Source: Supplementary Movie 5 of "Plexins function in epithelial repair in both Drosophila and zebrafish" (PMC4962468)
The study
The authors screened genes for cell-surface and secreted proteins in wounded Drosophila wing discs, then tested whether a related gene, plexin A1, matters for repair of the zebrafish larval tail fin. Fins are cut with a razor blade in anaesthetised larvae and followed during healing.

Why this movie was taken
It is a live view of the early stages of healing in the fin epithelium. The larva is Tg(cldnb:lynGFP), 3 days post fertilisation, in which a membrane-targeted GFP outlines epithelial cells (shown in grey, brighter means more GFP). No gene knockdown is mentioned for this movie. Single panel, showing only part of the tail fin. Imaging began immediately after transection; the printed clock runs from 0 to 790 min. The frame interval and scale are not stated. According to the caption, arrowheads added by the authors mark particular cells of interest.

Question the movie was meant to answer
How do individual epithelial cells at and near the cut behave over the hours after the fin is transected?

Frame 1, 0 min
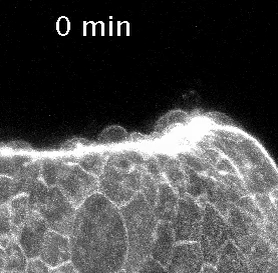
The larval fin fold is a thin sheet of skin wrapped around a core of matrix and sparse mesenchyme. From other work, its epidermis at 3 days has two layers: flat periderm cells sealed by tight junctions, and basal cells anchored to a basement membrane. Together they separate body fluid from fresh water, so a cut both opens the barrier and exposes cells to osmotic shock. In other larval fins, closure combines actomyosin contraction at the margin with movement of cells toward the wound. This movie asks what individual cells near the cut contribute, using lynGFP to follow their membranes.

Just after transection, the epithelium already ends in a continuous, very bright margin, thickest at a raised hump. Membrane is probably crumpled and stacked there as cut cells collapse and the sheet edge curls or contracts; GFP brightness alone cannot show an actin cable. Faint, rounded, membrane-bound domes bulge beyond the margin, probably blebs or swollen remnants of damaged cells. Behind it, cells still hold mutual contacts, but they vary widely in size, perhaps because both layers are seen together. Beside the hump, long boundaries curve alongside the margin, suggesting that cells there are stretched or folded by the cut. One strikingly large oval cell lies a few cells back, its identity unclear.

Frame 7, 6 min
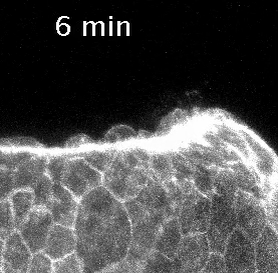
The epithelium is compacting toward the cut across the whole visible field, most obviously on the shoulder beside the hump. There, the broad band of tissue under the margin narrows progressively over six minutes, as its inner boundaries brighten, draw together and approach the edge. Folding of the sheet or contraction of marginal cells would both pile up lynGFP-bearing membrane this way.

Along the flatter margin, the edge moves outward by only about 5% of an oval-cell width, while the oval cell and its neighbours move two to three times as far. The tissue behind the cut therefore shortens by about 4% in six minutes. These cells keep their contacts and move as a connected sheet. In other larval fins, basal cells migrate toward a wound within minutes while the superficial layer contracts like a purse string, and the tissue contracts over 15–20 min (PMC7721437). Active migration, pulling from the margin and elastic recoil could all act here; neither layer nor myosin is labelled, and some tilting of the fin could contribute.

The domes beyond the edge persist. In other cells, active blebs usually retract within a minute or two, so swollen cell remnants now seem likelier.

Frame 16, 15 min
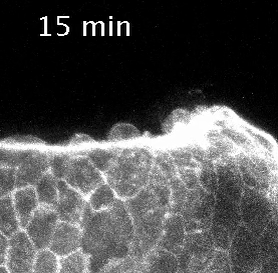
Away from the cut, the epithelium is now changing at the level of single cells. At the wound-facing tip of the large oval cell, a curved boundary appears by about 9 min and sharpens; the small cell it encloses then narrows steadily until 15 min, while its outline brightens. This looks like one cell shrinking its exposed area, probably by actomyosin constriction that crowds lynGFP-bearing membrane into a shorter perimeter. An overlying or underlying cell coming into focus could also reveal a new outline, though focus less readily explains its progressive narrowing. Division seems less likely, since no mitotic rounding or cleavage furrow is visible. The earlier "single oval cell" may therefore have been two superimposed or abutting cells.

On the shoulder, compaction continues: the folded band flattens further against the margin, and the cells behind it extend toward the wound. Elsewhere the margin barely advances, and the domes persist, still favouring swollen remnants.

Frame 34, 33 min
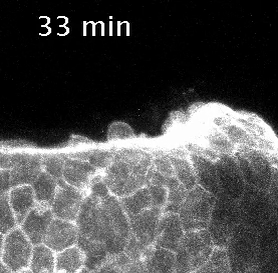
The epithelium is still contracting in isolated spots behind the wound. The small cell at the wound-facing tip of the oval cell keeps shrinking, and by 33 min it is about half as wide as when it first appeared; its neighbours stay in contact and the oval cell's tip tapers toward it. From about 21 min, lynGFP gathers into ragged bright patches on its wound-facing side, as expected if shortening junctions crumple surplus membrane. This sustained loss strengthens the case for constriction; extrusion or sinking beneath neighbours would look similar in this view.

On the shoulder, the earlier flattening gives way to thickening: the margin bows outward, and thin, slanted profiles become a cluster of plumper, rounder cells. Tissue is probably being drawn into this mound, because cells beside the hump lengthen toward it, although unfolding or swelling could contribute. The region just behind grows dimmer and loses boundaries, perhaps by leaving the focal plane.

The flatter margin falls back slightly, and its domes persist, while the cells behind it still creep toward the cut. The tissue between therefore shortens by another 3% or so, compacting without closing the wound.

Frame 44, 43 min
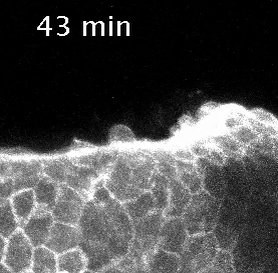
The epithelium is now being drawn along the cut rather than forward across it. The hump slides steadily toward the shoulder; cells within it and just beside it move the same way, while cells farther along the flatter margin move much less. That gradient is more than whole-fin drift would give, and suggests the connected sheet is being stretched toward the mound, probably by contraction there or by its fold unrolling. Unrolling fits the hump's gentler flank and its thinning crumpled band, where separate small cells now show and the rounded lobes along the rim stand out. Cell recruitment, or focus change, could also expose these outlines.

Behind the flatter margin, the small cell at the oval cell's tip has stopped shrinking measurably, and the lynGFP patches beside it have thinned. Constriction has therefore probably paused, and this cell gives no sign yet of being extruded. That margin still does not advance, and the large dome persists unchanged, as a dead remnant would.

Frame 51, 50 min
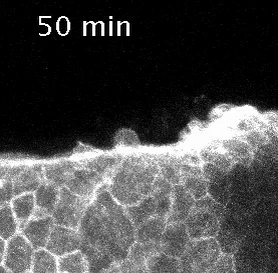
The margin is still being drawn along the cut toward the shoulder, now shearing relative to the cells behind it. The hump slides farthest, the domes follow less, and polygonal cells several rows back hardly move sideways. This gradient supports stretching of a connected sheet, although drift probably contributes. Cells beside the hump keep their contacts; their long shared boundary straightens until about 48 min, then kinks by 50 min, perhaps as tension eases or the focal plane shifts. The flatter margin makes no forward progress: it recedes slightly along with the tissue behind it, mainly as drift.

The oval cell and the small cell at its tip are still separated by a boundary through about 48 min, but by 50 min it has faded and their interiors look continuous. Fusion is unlikely; a focus change or overlap of the two epidermal layers fits better, especially as other outlines soften too. That makes my constriction reading less secure, and there is still no sign of extrusion.

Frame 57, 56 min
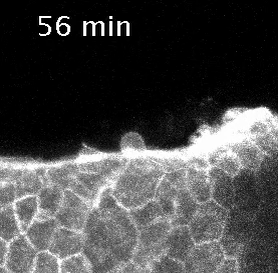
The margin is still being drawn along the cut toward the shoulder, with no net closure. The hump again slides farthest, the domes about half as far and the cells several rows back least. A fresh-tissue pull through a connected sheet still explains this gradient best, while the shared shift away from the wound is mostly drift.

Beneath the mound, rounded cells are resolving into a continuous row, and from about 53 min faint boundaries appear in the dim zone behind them. That zone therefore holds at least some intact, joined cells rather than a gap, and probably lies at another depth. The folded sheet may be flattening into view, but a focus shift could do the same, since the rounded cell under the flatter margin also gains a crisp lynGFP border.

At the oval cell's tip, the boundary enclosing the small cell becomes discernible again from about 53 min, arguing against fusion. The small cell shows no clear further shrinkage or extrusion.

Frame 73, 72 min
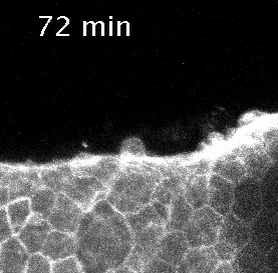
The wound rim is still sliding toward the shoulder, now with clear shear against the epithelium beneath it. The hump's lobes travel steadily that way and its crest leaves view, while the long junction just behind it barely moves sideways. Cells around the oval cell shift the opposite way, so the visible sheet is also being stretched modestly along the cut. This weakens my earlier picture of one connected sheet pulled along with the hump: the rim may belong to an overlying layer or fold that slides across these cells, perhaps as it flattens, since its bright band thins. The tissue again recedes slightly as a whole, without net closure.

Beside that junction, a complete cell outline emerges into the dim zone by 67–72 min, strengthening the case for intact epithelium there, at another depth.

On the flatter margin, a pointed remnant collapses, leaving a speck beyond the edge, which suggests damaged membrane is being shed; the large dome persists. The small cell at the oval cell's tip shows no further constriction or extrusion.

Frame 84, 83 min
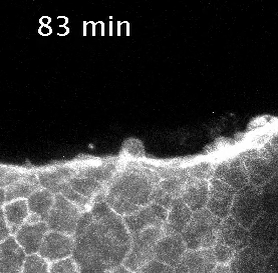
The epithelium behind the mound now shows itself to be continuous, while the crumpled rim keeps flattening. Between the long junction and the dim zone, a polygonal cell stays bordered on all sides, and by 83 min thin junctions branch beyond it to mark out further cells. These outlines fade and return from minute to minute, so shifting focus explains part of their appearance, but intact tissue at another depth now seems well supported. The lobes still slide toward the shoulder and sink slightly as the bright band thins, consistent with a fold unrolling; these cells shift little sideways.

Near the oval cell, ragged lynGFP patches draw into a straighter strand from the dome's base to the oval cell's tip, ending in a bright spot. Crumpled junctional membrane is probably being pulled taut or gathered, though overlapping layers could look similar. The small cell shows no clear further constriction.

The margin recedes slightly while the dome stays put and stands prouder on a narrower base, perhaps approaching detachment. There is still no net closure.

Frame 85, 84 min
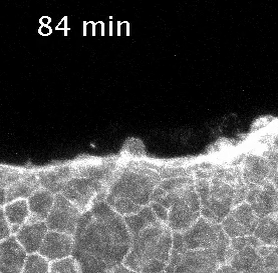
The epithelium itself probably changed little in this minute; what changed is how much of it we can see. The dim zone behind the mound abruptly fills with contiguous, lynGFP-outlined polygonal cells reaching close to the rim. Cells could not migrate in, or build so many junctions, within a minute, while cells around the oval cell stay almost in place, so a focal shift is the likely cause. It confirms that intact, joined epithelium lies behind the mound at another depth, so the sheet is tilted or curved there. Many outlines do not match those seen at 83 min, suggesting that a different level, perhaps the other epidermal layer, is now in view.

The rim beside the mound also looks broad and bright again, so its earlier thinning is weaker evidence for an unrolling fold than I suggested. Likewise, the bright spot at the oval cell's tip fades, weakening the case for membrane gathering there. The margin does not advance, and the dome stays attached.

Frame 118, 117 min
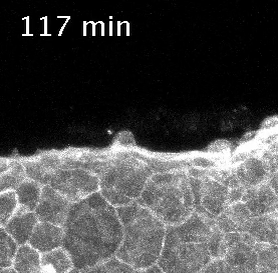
The epithelium behind the flatter margin is smoothing out a crumpled strip and becoming a more regular mosaic. The ragged lynGFP band between the dome's base and the oval cell's tip holds until about 90 min, breaks up by 95–100 min, and gives way by 106 min to a thin, straight junction along the oval cell. By 117 min, a broad, flattened cell is outlined between that junction and the margin. The steady sequence suggests a relaxing fold or junctions regaining tension, with surplus membrane spreading out or being internalised; a slow focus change could contribute. The bright patch on the nearby rim also thins.

The flatter margin now moves outward for the first time in a while, but the oval cell moves just as far and the shoulder hardly at all. Rotation or drift of the fin explains this better than crawling, so net closure remains unproven. The small dark profile at the oval cell's tip persists without clear extrusion, and the dome stays attached.

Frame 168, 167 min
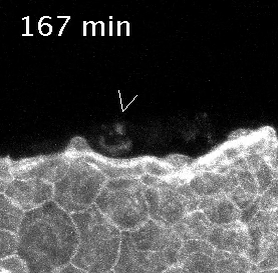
The shoulder is shedding a membrane-labelled body from its rim. A small lobe there flattens between 117 and 138 min, the authors' arrowhead marks the spot from 136 min, and at 144 min labelled material lifts off it. By about 148 min it is separate, with a continuous rim beneath. It stays over the hollow beside the shoulder until about 158 min, then between 159 and 160 min shifts by roughly one oval-cell width toward the dome, where it shows as a rounded profile with a curved rim and keeps its place through 167 min. Nearly all this movement falls within one minute, which fits passive transport in the medium better than crawling, although another piece swinging into focus could contribute. LynGFP suggests epithelial origin: probably an extruded marginal cell or a swollen remnant of one cut earlier, since the lobe had been attached to the rim for a long time. A phagocyte carrying labelled debris is less likely.

The epithelium keeps its neighbours and junctions, without net closure. The dome and oval cell shift together away from the shoulder, so drift dominates here and probably contributed more to the earlier sliding than I allowed. The rim lobes lag somewhat, leaving slight stretch along the cut.

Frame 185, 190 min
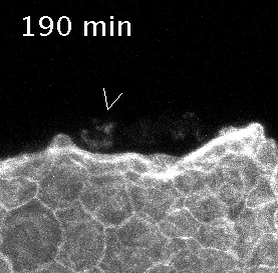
The membrane-labelled object outside the cut is not travelling on its own: it moves with the tissue. Through 190 min it keeps nearly the same place in the hollow beside the dome, while the dome, the cells beneath it and the shoulder shift together by almost the same amount. It has probably lodged against the wound surface or in loosely attached debris, since the fainter cluster nearer the shoulder drifts along too. Its curved rim lasts until about 184 min, then looks more broken and patchy by 190 min. That could be a damaged cell fragmenting, or merely a rotation or focus change. Its long rest after one abrupt shift gives no sign of crawling and suits a shed cell or fragment carried by the medium.

The epithelium holds its neighbours and junctions. Along the notch and shoulder, the mottled marginal lynGFP narrows into a smoother strand, consistent with surplus membrane smoothing out or a slight depth change. The margin and the cells behind it shift outward together only slightly, so there is still no net closure, and the dome stays attached.

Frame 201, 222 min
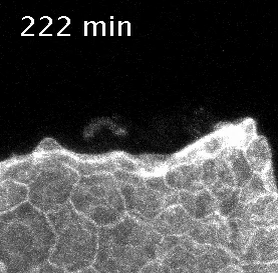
Under the shoulder, lynGFP is gathering at the rim without the cells behind packing more tightly. By 206–212 min, a broad lynGFP-rich zone builds beneath the hump. Behind it, vague outlines resolve into a row of narrow cells by 222 min, some elongated toward the cut, and a rounded cell stands out on the hump's far flank. Several of these, including a dark elongated cell, are already present at the start of this interval, so their clarity is partly a change of view. The cells there narrow by only 1–2% along the cut and lengthen by about 2% toward it, keeping nearly the same area. A slight pull toward the hump fits; a folding rim, local contraction or a deeper layer tilting into view could all gather the label. The shoulder edges outward with the cells behind it while the dome side recedes slightly, so fin rotation is likelier than closure.

The object outside the cut becomes one smooth arch between 216 and 222 min, perhaps a bent membrane fragment turning into view or a deforming cell. I was wrong to call it lodged: it barely moves while the dome drifts away, so it is only loosely attached at most, and this shows no active crawling.

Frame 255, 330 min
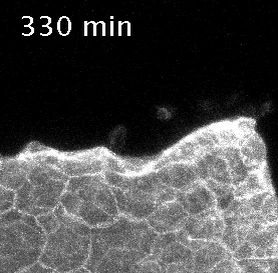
The epithelium on the shoulder is now advancing locally, though modestly. Between 222 and 330 min, its straight slope swells gradually into a smooth convex arc spreading toward the notch. Cells several rows back also move outward, covering about half the rim's distance, and the hump's tip less; beyond that shared shift, the rim gains roughly a tenth of an oval-cell width. The tissue behind shortens toward the cut by about 5%, so cells are probably being drawn or pushed into the margin. Small rounded profiles gradually resolve within the thick lynGFP-rich band, leaving a thinner bright rim, as if a fold were also opening out; contractile smoothing is possible, but actomyosin is unlabelled. Between the dome and the notch, the low rim bulge sharpens into a peak, and the strip from it to the nearest junction widens by about a quarter, so spreading is not confined to the shoulder.

Behind the shoulder, a dark cell gradually loses exposed area while its rounded neighbour broadens without a gap opening. Probably one constricts or sinks as the other takes its place, although tilt could mimic this; extrusion is not seen.

Outside, the arch closes into a loop and by 294 min has separated into two pieces that drift apart and change orientation. This favours passive, fragmenting debris over a migrating cell. The dome flattens slightly but stays attached.

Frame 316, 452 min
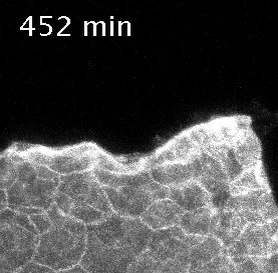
The wound edge is now becoming smoother rather than closing. The shoulder keeps its convex arc, and the small outward shift of its rim is matched by the cells behind it, so the local advance has slowed or paused. Along the flatter margin, the dome sinks into a low bulge, with no clear detachment. It and the nearby rim peak slide farther from the shoulder than the oval cell below, so the rim is again shearing or spreading over cells that keep their neighbours.

Outside, the elongated fragment tips over and settles into the notch by about 370–390 min, and the rounded one gradually sinks onto the shoulder and fades. This fits passive debris collecting on the wound; uptake by cells is not visible.

Under the hump, a dark elongated cell narrows, mostly after 432 min, through lateral squeezing, constriction or tilt. The dark cell behind it persists without shrinking further, so its earlier narrowing was not a step toward prompt extrusion.

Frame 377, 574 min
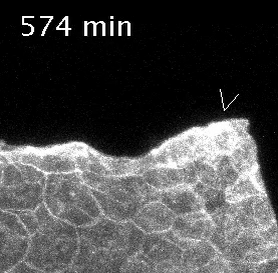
The epithelium is remodelling its rim without closing the wound. On the shoulder, the smooth arc flattens, and from about 514 min a shallow dent persists beside a raised, lynGFP-rich crest, which the authors' arrowhead marks by 540 min. A rounded profile beneath the crest is already visible at about 500 min and clearest at 534–554 min, then blurs; it may be a cell rounding up or crowded by neighbours. Local contraction could produce the dent, as could loss of membrane; no cell visibly leaves.

In the notch, the patchy debris disappears by about 534 min. The thick lynGFP band there gives way to a thin junction with a smooth strip of tissue outside it, probably as cells spread and folded membrane relaxes. The debris may have been shed or covered.

The dark elongated cell under the hump broadens again and becomes rounder, so its earlier narrowing was reversible, or partly tilt, rather than lasting constriction. The dark cell behind it persists. The dome side slides away from the shoulder farther than the cells between, a slight stretch along the cut or fin rotation.

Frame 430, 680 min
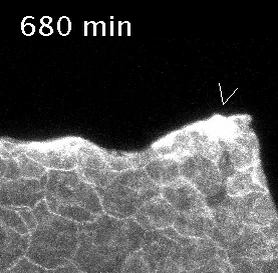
A cell at the shoulder's crest, under the authors' arrowhead, is shrinking from view, probably by constricting and perhaps in preparation for extrusion. Until about 626 min it remains a rounded profile with a broad interior. By 644 min that interior has shrunk to a small opening inside a thick lynGFP-rich ring, and by 662 min it has closed into a solid mass. Contraction of the cell, or of neighbours around it, would crowd membrane this way, although a loss of focus could exaggerate the closure. By 680 min the mass bulges slightly beyond the rim, and the dent beside it has smoothed out. No cell has yet separated, so extrusion is not established. The profile that I said blurred after 554 min was evidently a persistent cell.

The dark elongated cell beneath narrows again by 680 min, perhaps drawn or squeezed by this contraction, but its width has already proved reversible. The epithelium stays joined, and the rim and the cells behind it shift outward by similar amounts, so drift still explains most of that movement.

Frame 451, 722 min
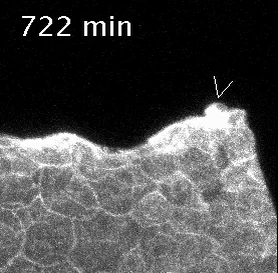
The shoulder epithelium now appears to be extruding the constricted cell at its crest. The compact, lynGFP-rich mass stays almost flush with the rim until about 694 min. By 702 min it stands out as a rounded knob with a sharp step on its notch-facing side, and by 722 min it projects farther still. It rises more than the neighbouring corner of tissue, so drift alone cannot explain the protrusion. This strengthens the extrusion reading from 680 min, in which the solid mass was a cell losing its exposed area before being pushed out.

In other epithelia, neighbours expel a cell by contracting actomyosin around its base. That would fit the narrowing of the bright mass here, but neither actomyosin nor cell death is labelled. By 722 min a dimmer, rounded cap tops the knob, perhaps a bleb or part of the cell's interior turning into view.

The knob remains attached, and no gap opens beneath it. The dark elongated cell below persists without a sustained change in width, so it gives little sign of being pulled into the extrusion site.

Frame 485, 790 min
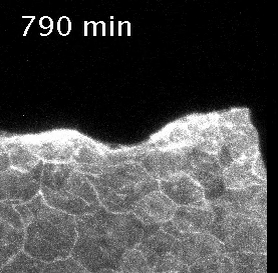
The shoulder epithelium completes the extrusion. From 722 to 732 min the knob swells into a smooth dome that is still attached to the crest; by 734 min it has come away as a sphere with patchy lynGFP just outside the rim, and by 736 min it is out of view, probably carried off in the medium. After roughly an hour of constriction and slow bulging, final release therefore takes about two minutes, as expected if the last attachments give way suddenly. About an hour is also a typical extrusion time in cultured epithelium (PMC7810754). The sphere is slightly over half an oval-cell width across, close to the rounded profile seen before constriction, so a whole or nearly whole cell seems to have left; whether it was alive or dying cannot be told.

The rim beneath is continuous at 734 min, with no hole where the cell had been, so neighbours probably closed under it as it was expelled. A lynGFP-rich patch left at the crest fades by about 756 min, consistent with crowded junctional membrane spreading out.

Thereafter the sheet is nearly static through 790 min. The notch remains, the dark cells below persist, and sharper outlines mostly suggest focus. Cell loss here therefore refines the margin without visible advance.

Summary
The larval fin epidermis, from other work a two-layered barrier, met this cut with a crumpled, lynGFP-rich margin and swollen membrane domes at 0 min. Within 6 min the shoulder compacted and the tissue behind the whole visible edge shortened by about 4%; by 83 min this shortening had built up to about 15%, with some 7% stretch along the cut, though tilt may contribute. From 9–33 min a small outline behind the cut shrank, then stopped. By 50 min the hump had slid along the cut; drift explains part of this. Between 90 and 117 min, a ragged strip near the oval cell became a straight junction. At 144–148 min a lobe of the shoulder rim lifted off as a membrane-labelled body, was carried along the cut, and had fragmented by 294 min. The shoulder swelled modestly into a convex arc between 222 and 330 min, and the dome flattened by 452 min. A crest cell constricted at 626–662 min, protruded by 702 min, broke free between 732 and 734 min and was gone by 736 min. The remaining cells stayed joined over a smoother rim. Closure was not demonstrated, though drift and the partial view limit that conclusion.

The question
Partly. Cells near the cut mostly keep their contacts while changing shape and exposed area. They first move together toward the margin, compacting the tissue more than advancing the edge; later the shoulder reshapes locally (222–330 min). The margin sheds material: a pointed remnant collapses by 72 min, a rim lobe detaches (144–148 min), and one cell constricts (626–662 min), protrudes (702–732 min) and is released (734 min), with a continuous rim beneath. That extrusion is the clearest single-cell behaviour; the earlier lobe may be another extruded cell or a remnant of one. Early constriction (9–33 min) is less secure, because outlines changed with focus (50 and 84 min). No individual cell is clearly seen crawling over the wound, dividing or exchanging neighbours. Without a depth view, layer markers, a fixed reference, actomyosin or death labels, layer, force and cell fate remain unresolved.

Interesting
Extrusion occurs late and slowly: roughly an hour of constriction and bulging precedes release within about two minutes. It could remove a damaged or crowded cell long after the cut. I am confident of the cell's loss, but not its cause. Imaging myosin with a caspase or viability reporter, and inhibiting each, would test this.

The dark elongated cell under the hump narrows (432–452 min), rounds (by 574 min) and narrows again (by 680 min). Reversible squeezing could let tissue absorb changing tension without losing cells, but tilt is a serious alternative; confidence is low. Volumetric imaging of mosaic-labelled cells, with laser cuts to nearby junctions, could separate these.

The ragged lynGFP strip becomes a straight junction (90–117 min), and the notch band later thins (by 534 min). Surplus membrane may unfold or be internalised. I am moderately sure of the smoothing, less of the mechanism. Depth stacks, endocytic markers and blocked endocytosis would distinguish them.

